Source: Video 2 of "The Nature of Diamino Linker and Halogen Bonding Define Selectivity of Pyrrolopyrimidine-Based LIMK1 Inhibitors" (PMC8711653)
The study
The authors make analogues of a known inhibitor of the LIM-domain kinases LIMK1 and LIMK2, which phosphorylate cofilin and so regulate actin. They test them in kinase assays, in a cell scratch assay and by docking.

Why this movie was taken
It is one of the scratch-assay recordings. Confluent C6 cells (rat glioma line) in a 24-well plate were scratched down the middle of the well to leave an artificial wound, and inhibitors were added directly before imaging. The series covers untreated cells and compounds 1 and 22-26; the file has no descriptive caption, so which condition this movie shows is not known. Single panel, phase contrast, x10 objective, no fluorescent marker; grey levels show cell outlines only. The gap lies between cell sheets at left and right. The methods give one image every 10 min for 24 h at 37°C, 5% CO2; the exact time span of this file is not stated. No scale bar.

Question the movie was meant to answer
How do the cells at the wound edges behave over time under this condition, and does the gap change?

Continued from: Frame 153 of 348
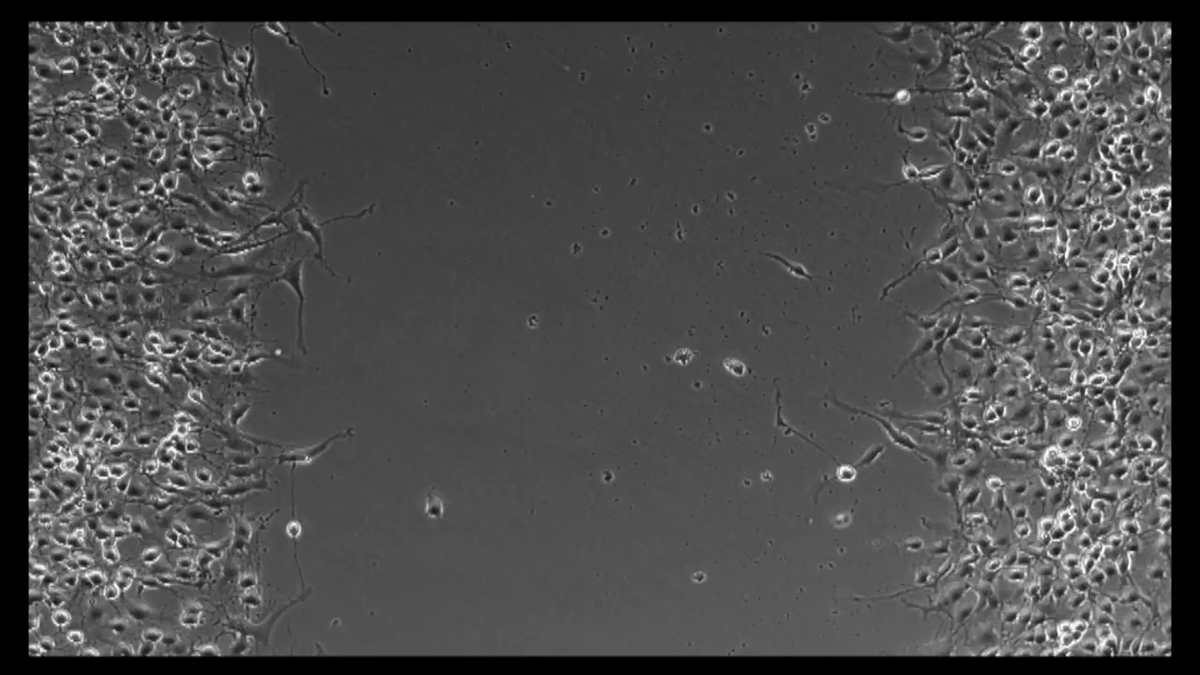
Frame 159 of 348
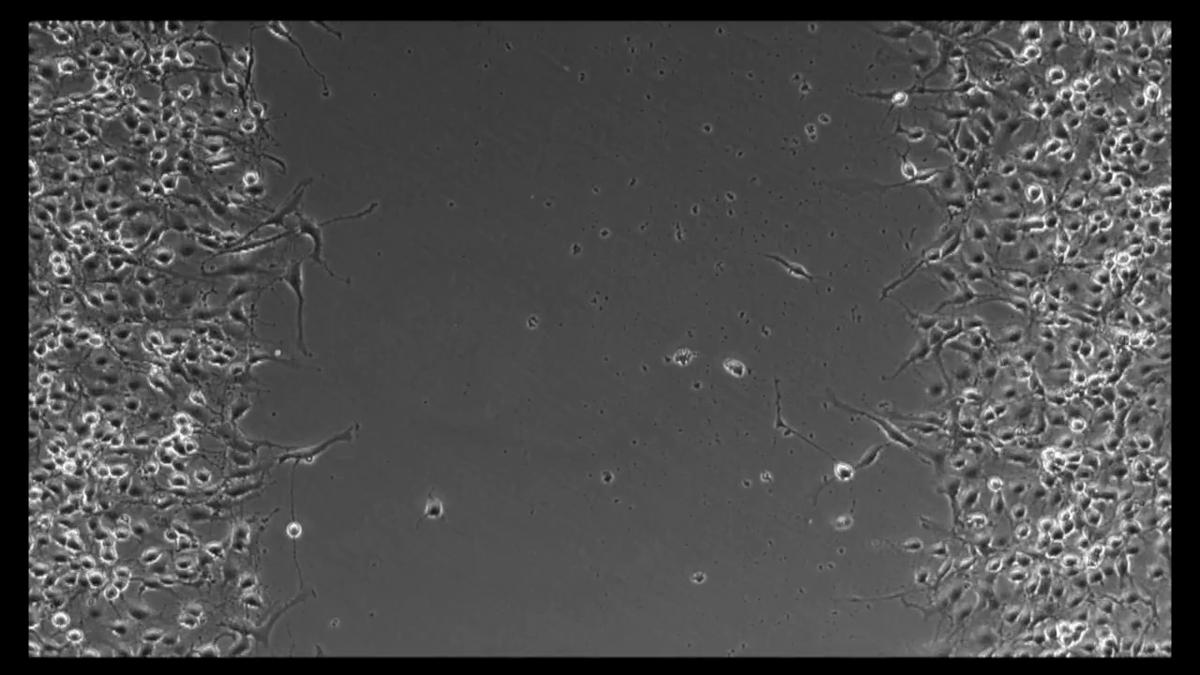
The holding phase gives way to renewed protrusion, more in cells redirecting their fronts than in either sheet advancing. In the left sheet's lower leader, the outer process lengthens slightly and thickens, so cytoplasm is probably flowing in behind an anchored tip. Higher on that margin, a cell swings a dark, curved arm into the bare dish about halfway through, then holds it. The branched leader's body bends while its tip stays put, and the cell below narrows toward its long process, probably from internal contraction against held adhesions.

The right sheet's star-shaped group sends out a new upper arm and spreads, supporting my reading that its retreat was temporary. A thin process lower on that margin also reaches further.

Deep in the left sheet, rounded cells sit in touching pairs that were already paired when the interval began, so they are no evidence of a division now. The tethered cell stays single. The gap's overall width barely changes, so repopulation still depends on scattered leaders.

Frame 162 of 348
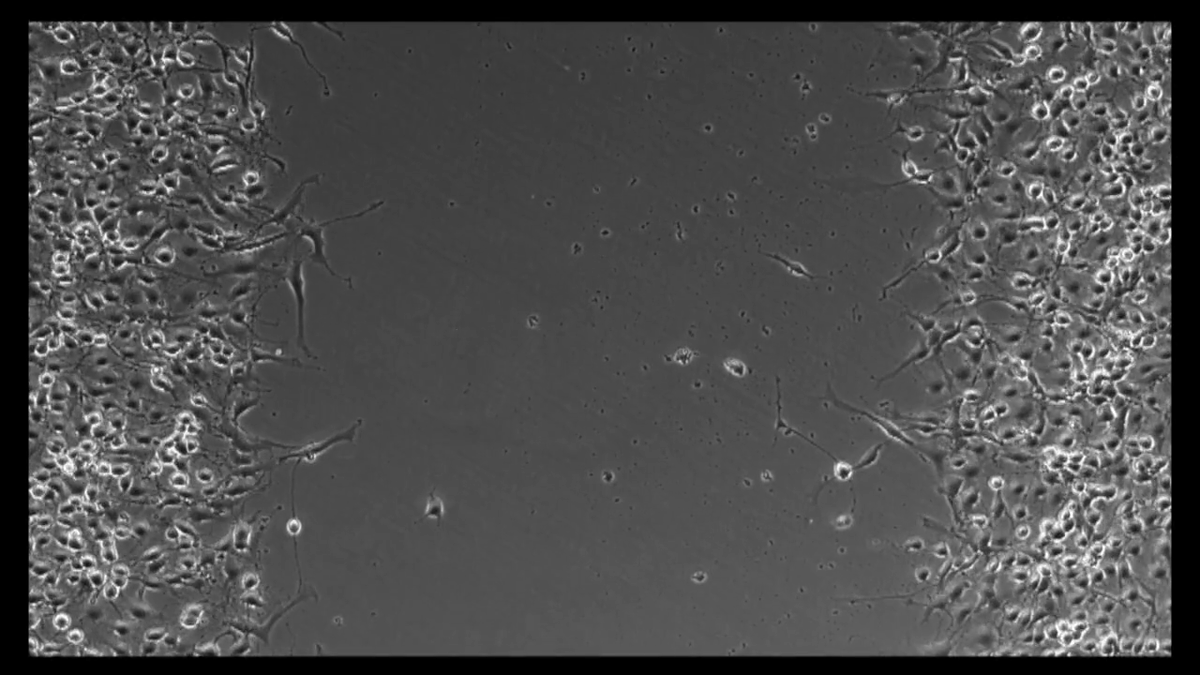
Leading cells keep feeding arms that already hold while cells around them flatten or round up, so activity is high but neither sheet advances. In the right sheet's star-shaped group, the lower arm lengthens and its body draws out behind it, extending the spreading described last time; actin assembly at the tip probably outpaces its recycling there. Near the top of that margin, a rounded cell that kept a process into the gap loses its bright outline in the last step and becomes a low spindle, probably re-spreading along that anchored process. A cell just behind the star-shaped group instead becomes rounder and brighter.

On the left, the long process crossing the branched leader creeps forward, its cell body still back inside the sheet, and the cell below the leader thickens along its own long process, probably as cytoplasm flows in. The curved arm above looks shorter, so it may not be securely attached. The tethered cell remains round and undivided. With only about two imaging steps covered, the unchanged gap says nothing about LIMK inhibition.

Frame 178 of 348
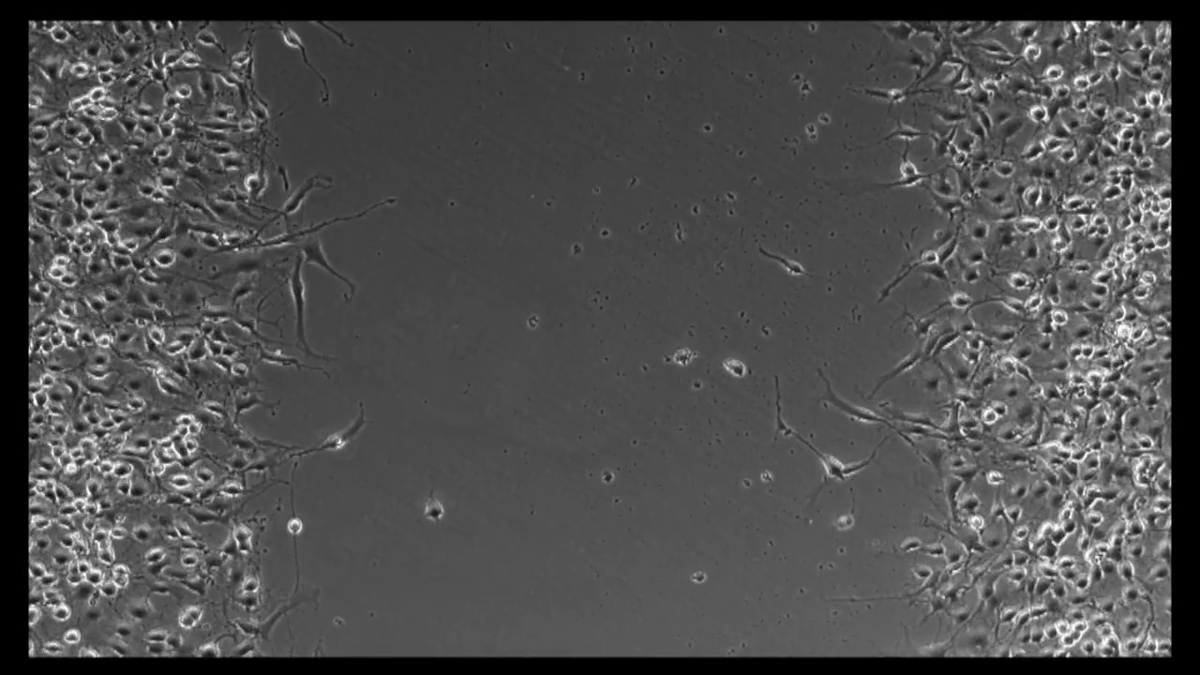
Crawling cells now complete two steps that had stalled: re-spreading after rounding, and moving the body into an anchored arm. Beside the right sheet, the formerly polarised cell stays round at first, then flattens quickly before mid-interval into an angular cell with several arms. It yields no separate daughter, so its rounding was probably a contractile pause rather than mitosis. The process growing from the far end of its upper thread persists through this. The short spindle stays in contact with its body and begins slipping toward it, drawing thin on the side facing the sheet.

In the left sheet's lower leader, the body slides out along its process while the tip holds, probably pulled against firm front adhesions by actomyosin, dynein or both. Behind the branched leader, the cell that owns the long crossing process starts to bring its own body out along it, while that tip creeps on.

The right sheet's star-shaped group draws into longer spindles, its lower arm gaining further, so this front is lasting longer than its earlier one. The tethered cell remains round. After about an hour, the gap narrows only locally, which cannot show whether LIMK is inhibited.

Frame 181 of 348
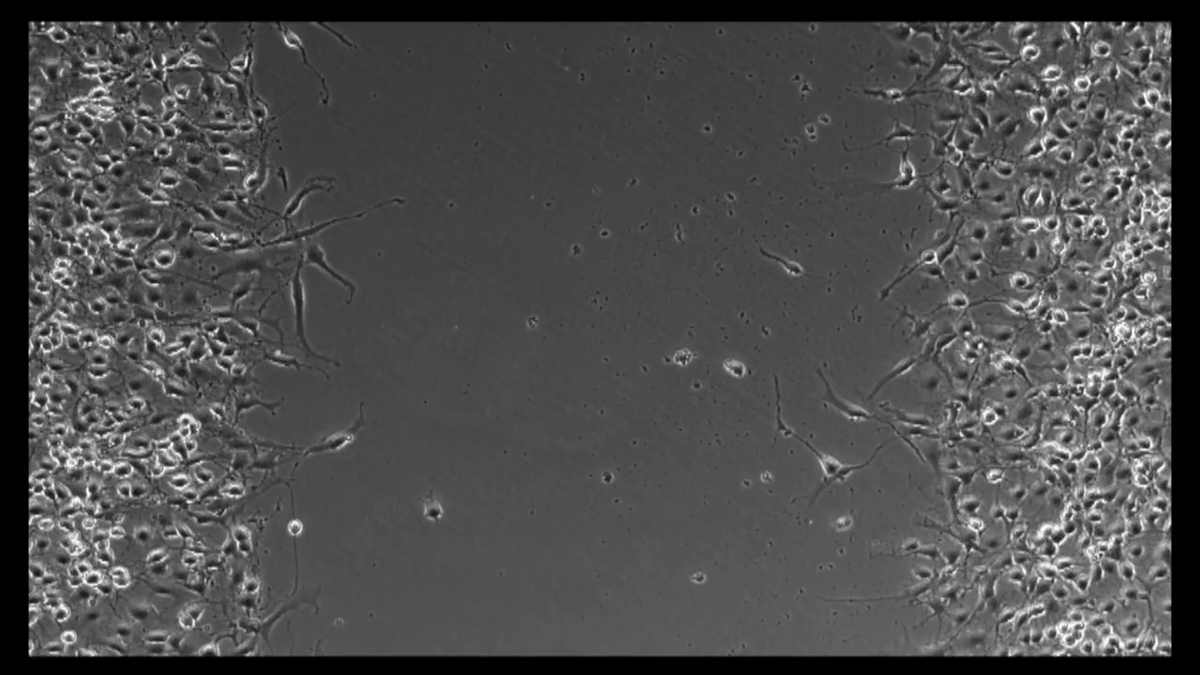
The margin cells return to sending out thin exploratory processes, while most of the bodies that had just moved now rest. On the lower right margin, the longest thread pushes further into the bare dish and a compact cell above it puts out a new fine process early on. Near the top of the same sheet, another edge cell adds a slender arm. Thin, fast extensions like these are probably actin-driven probes, laid down before firm adhesion or bulk flow. The star-shaped group's lower arm holds without gaining. Beside the formerly polarised cell, the short spindle is the exception: its bulk drops in against that cell, leaving only a thin thread toward the sheet.

On the left, the long process crossing the branched leader creeps forward again, with its own body now a slim spindle at the margin. The lower leader keeps its tip in place while its body stretches and flattens slightly, so last interval's pull does not continue. Higher up, a rounded edge cell lengthens along the margin, probably re-spreading sideways rather than into the gap.

The tethered cell remains round. The gap is essentially unchanged over about two imaging steps, which says nothing about LIMK inhibition.

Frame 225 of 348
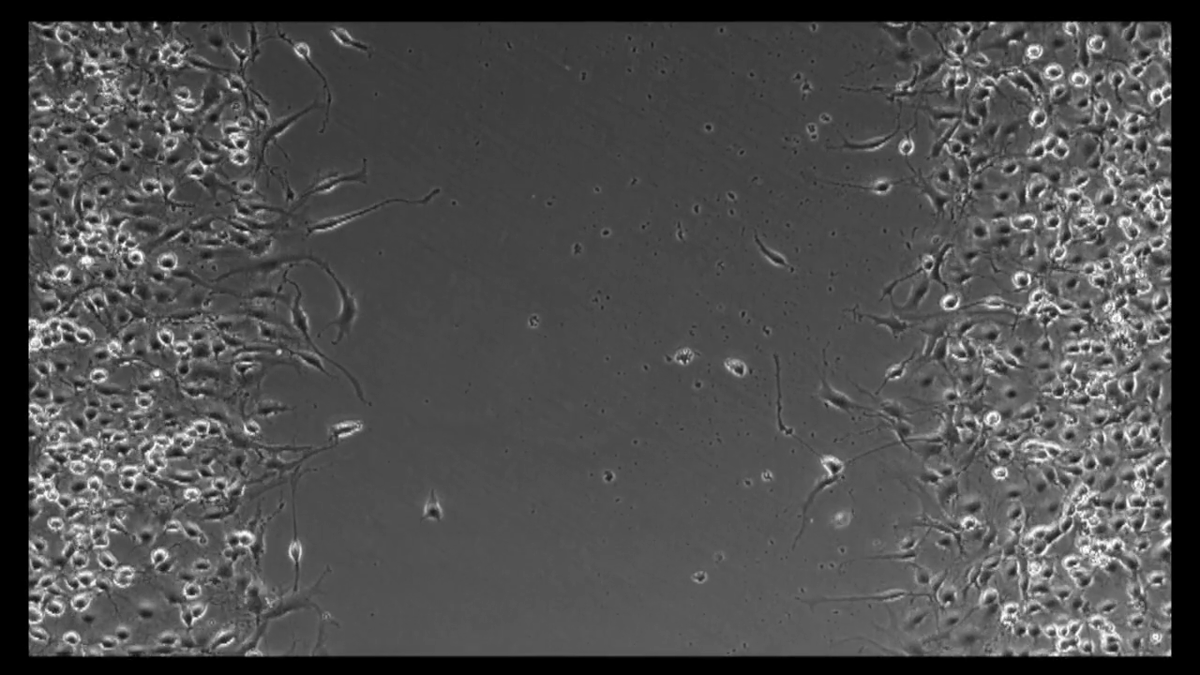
Margin cells turn their anchored arms into body movement again, ending the rest I described last time. Over about three hours, the left sheet's lead changes hands: the cell behind brings its body out along its long process and pushes the tip steadily outward, passing the branched leader. I call it the long-process leader. The branched leader meanwhile slides its bulk into its own curved arm, leaving a long, arched tail anchored in the sheet. Actomyosin, perhaps with dynein, is probably hauling these bodies forward, with slow rear release limiting the second.

Beside the right sheet, the short spindle slips past the formerly polarised cell. Its front lengthens on the gap side and its body starts to emerge there, trailing a thread back to the sheet, so one cell overtakes another without either stopping it. The formerly polarised cell rounds late, while the process on its upper thread grows by roughly a third. In the right sheet's upper part, two cells move outward as spindles behind new processes. Lower down, the long thread thickens, probably as cytoplasm fills it, so that probe became a working arm.

The left sheet's lower leader stretches further, then past mid-interval abruptly loses its front and rounds up, still tethered behind. The tethered cell finally elongates into a spindle without dividing, further weakening the mitosis idea.

The gap narrows modestly, still through individual leaders; without a control, this cannot show whether LIMK is inhibited.

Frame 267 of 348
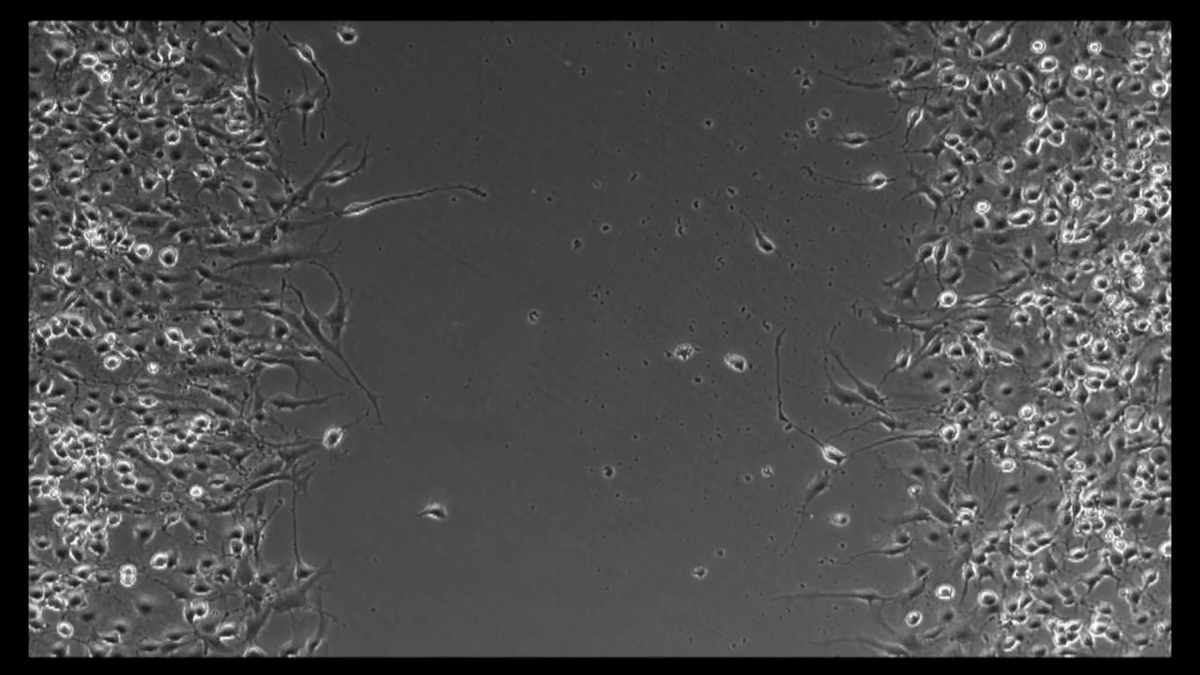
Front advance and rear anchoring now pull leaders apart in their behaviour: some keep crawling, while others stall. Over about three hours, the left sheet's long-process leader steadily drives its tip outward and its body follows about half that distance. On the lower right margin, the cell that filled its thread also moves outward behind a still-growing tip. Both probably couple actin assembly in front to motor-driven pulling on firm adhesions.

Elsewhere, the branched leader with its arched tail gains no ground and meets the neighbour below it. The lower leader stays round with only a thin thread ahead of it, so it has not rebuilt its lost front. In the right sheet, a broad arm extends early, then partly withdraws.

The tethered cell slides down its thread and apparently flattens among lower edge cells, suggesting that the thread was a usable track. Beside the right sheet, the short spindle finishes passing the formerly polarised cell and stands clear on its gap side, which confirms two cells that had been in contact. Deep in the left sheet, a rounded doublet, two-lobed from the start, stays joined for the whole interval, longer than a normal division would take.

The gap narrows slightly, mainly at persistent leaders; LIMK inhibition remains untestable without a control.

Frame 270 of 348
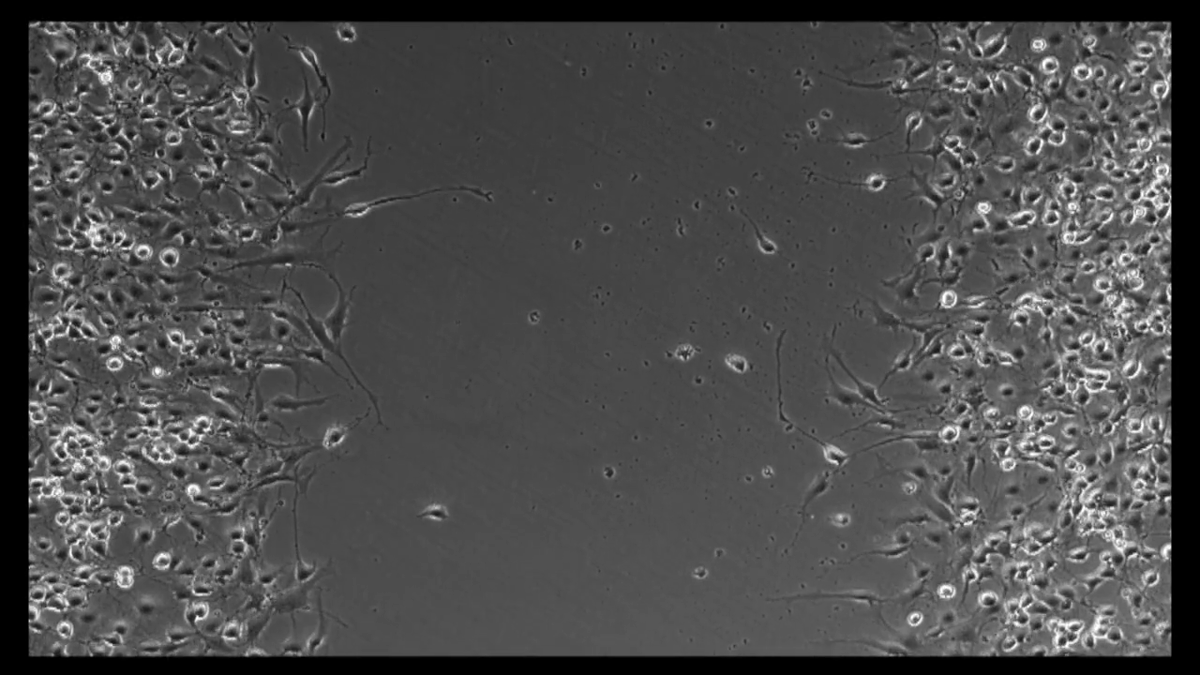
The persistent leaders keep feeding their front tips while their bodies wait, the protrusion half of the crawling cycle. The left sheet's long-process leader edges its outer tip forward, and the lower right cell that had filled its thread also reaches slightly further; neither body clearly follows. Actin assembly at these tips probably continues through the pauses between pulls. Near the top of the left margin, an edge cell draws its body into a slimmer spindle along the wound, so its spreading closes no gap.

Near the lower right margin, a rounded cell blurs and then returns to focus while spread neighbours stay sharp. It probably sits above the dish on a weak hold, so this is not detachment followed by re-attachment. The left sheet's lower leader remains round, with no rebuilt front.

Only about two imaging steps have passed, so the unchanged gap says nothing about LIMK inhibition.

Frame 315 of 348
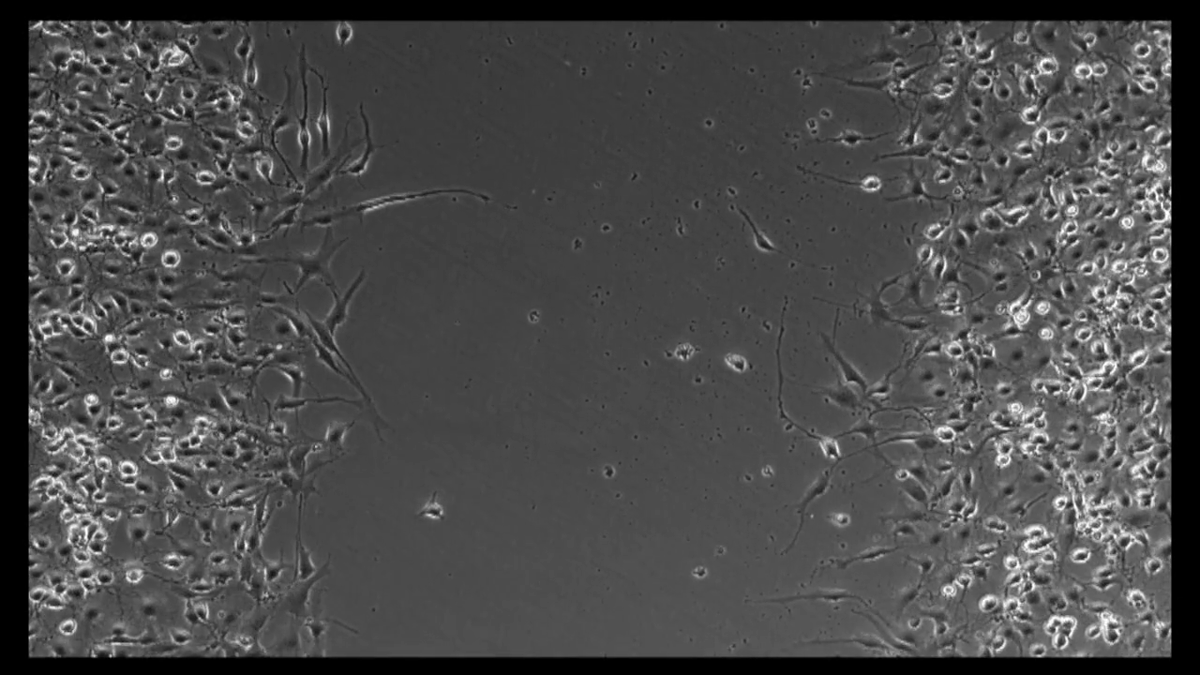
Crawling now shifts from pushing the front to hauling the body, the step the leaders were waiting for. Over about three hours, the left sheet's long-process leader holds its tip while its body slides out along the arm and lengthens into a slim spindle. Pulling against firm front adhesions probably does this. The lower right leader instead advances both tip and body, and spindle cells extend behind it late.

The left sheet's lower leader recovers and then fails again. From early in the interval it flattens and thickens its thin thread into a new front, which reaches the tip of the neighbour above it around mid-interval; late on it draws this front back and settles as a compact cell. Rebuilding a front is therefore possible after full rounding, but this one did not hold. Near the top of the left margin, cells line up as spindles along the wound, so their motility closes little.

In the right sheet's star-shaped group, fine probes reach out; a rounded cell just behind becomes two-lobed mid-interval, then dims, possibly through division or re-spreading. The formerly polarised cell stays round, yet the process on its upper thread grows by more than a quarter. The gap narrows only locally, leaving the condition undetermined.

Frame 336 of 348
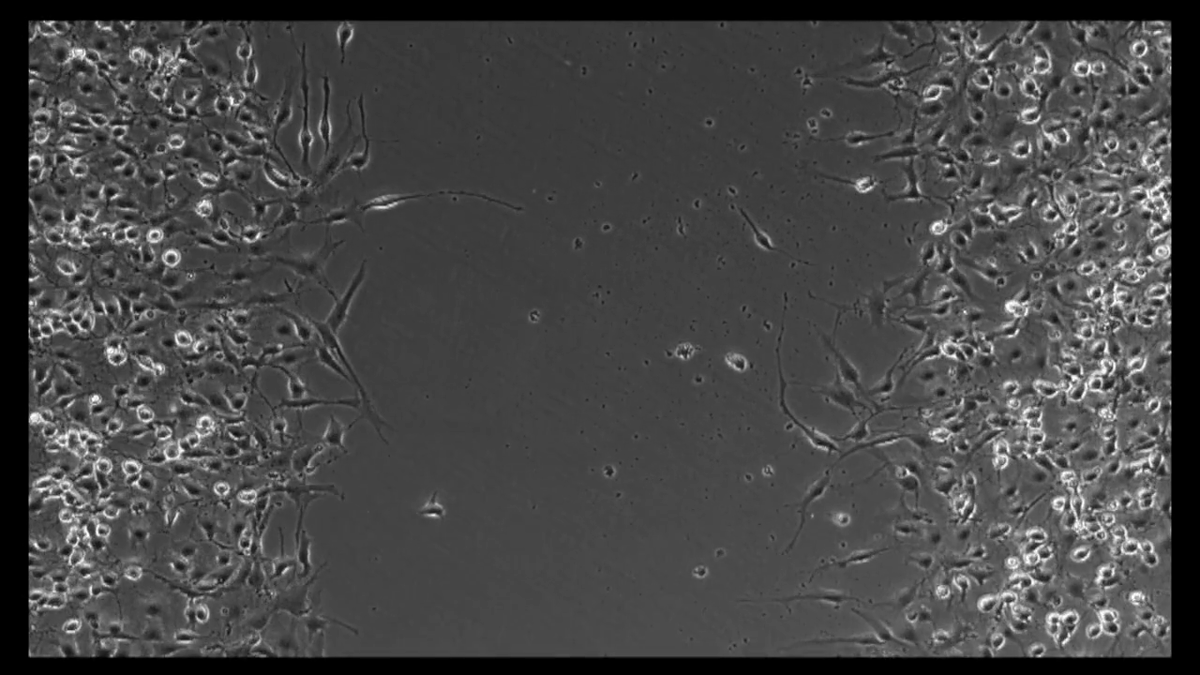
The left sheet's long-process leader returns to pushing its front after the last body pull. Over about 90 minutes, its tip extends further into the bare dish as a thin arm, while its body moves little and shortens into a compact spindle. Actin assembly probably drives the tip, with rear contraction gathering the body. The lower right leader now stalls, with tip and body both almost still.

The formerly polarised cell, round at first, flattens around mid-interval into a spindle without separate daughters, again favouring a contractile pause over mitosis; its long upper process stays extended. In the left sheet's lower part, an edge cell sends out a broad new arm late, while a thread along the margin shortens.

Deeper in the right sheet, a cell turns bright and knobbly mid-interval, possibly blebbing or dying. The gap remains wide open, its local narrowing set by one persistent leader; without a control, this still cannot reveal LIMK inhibition.

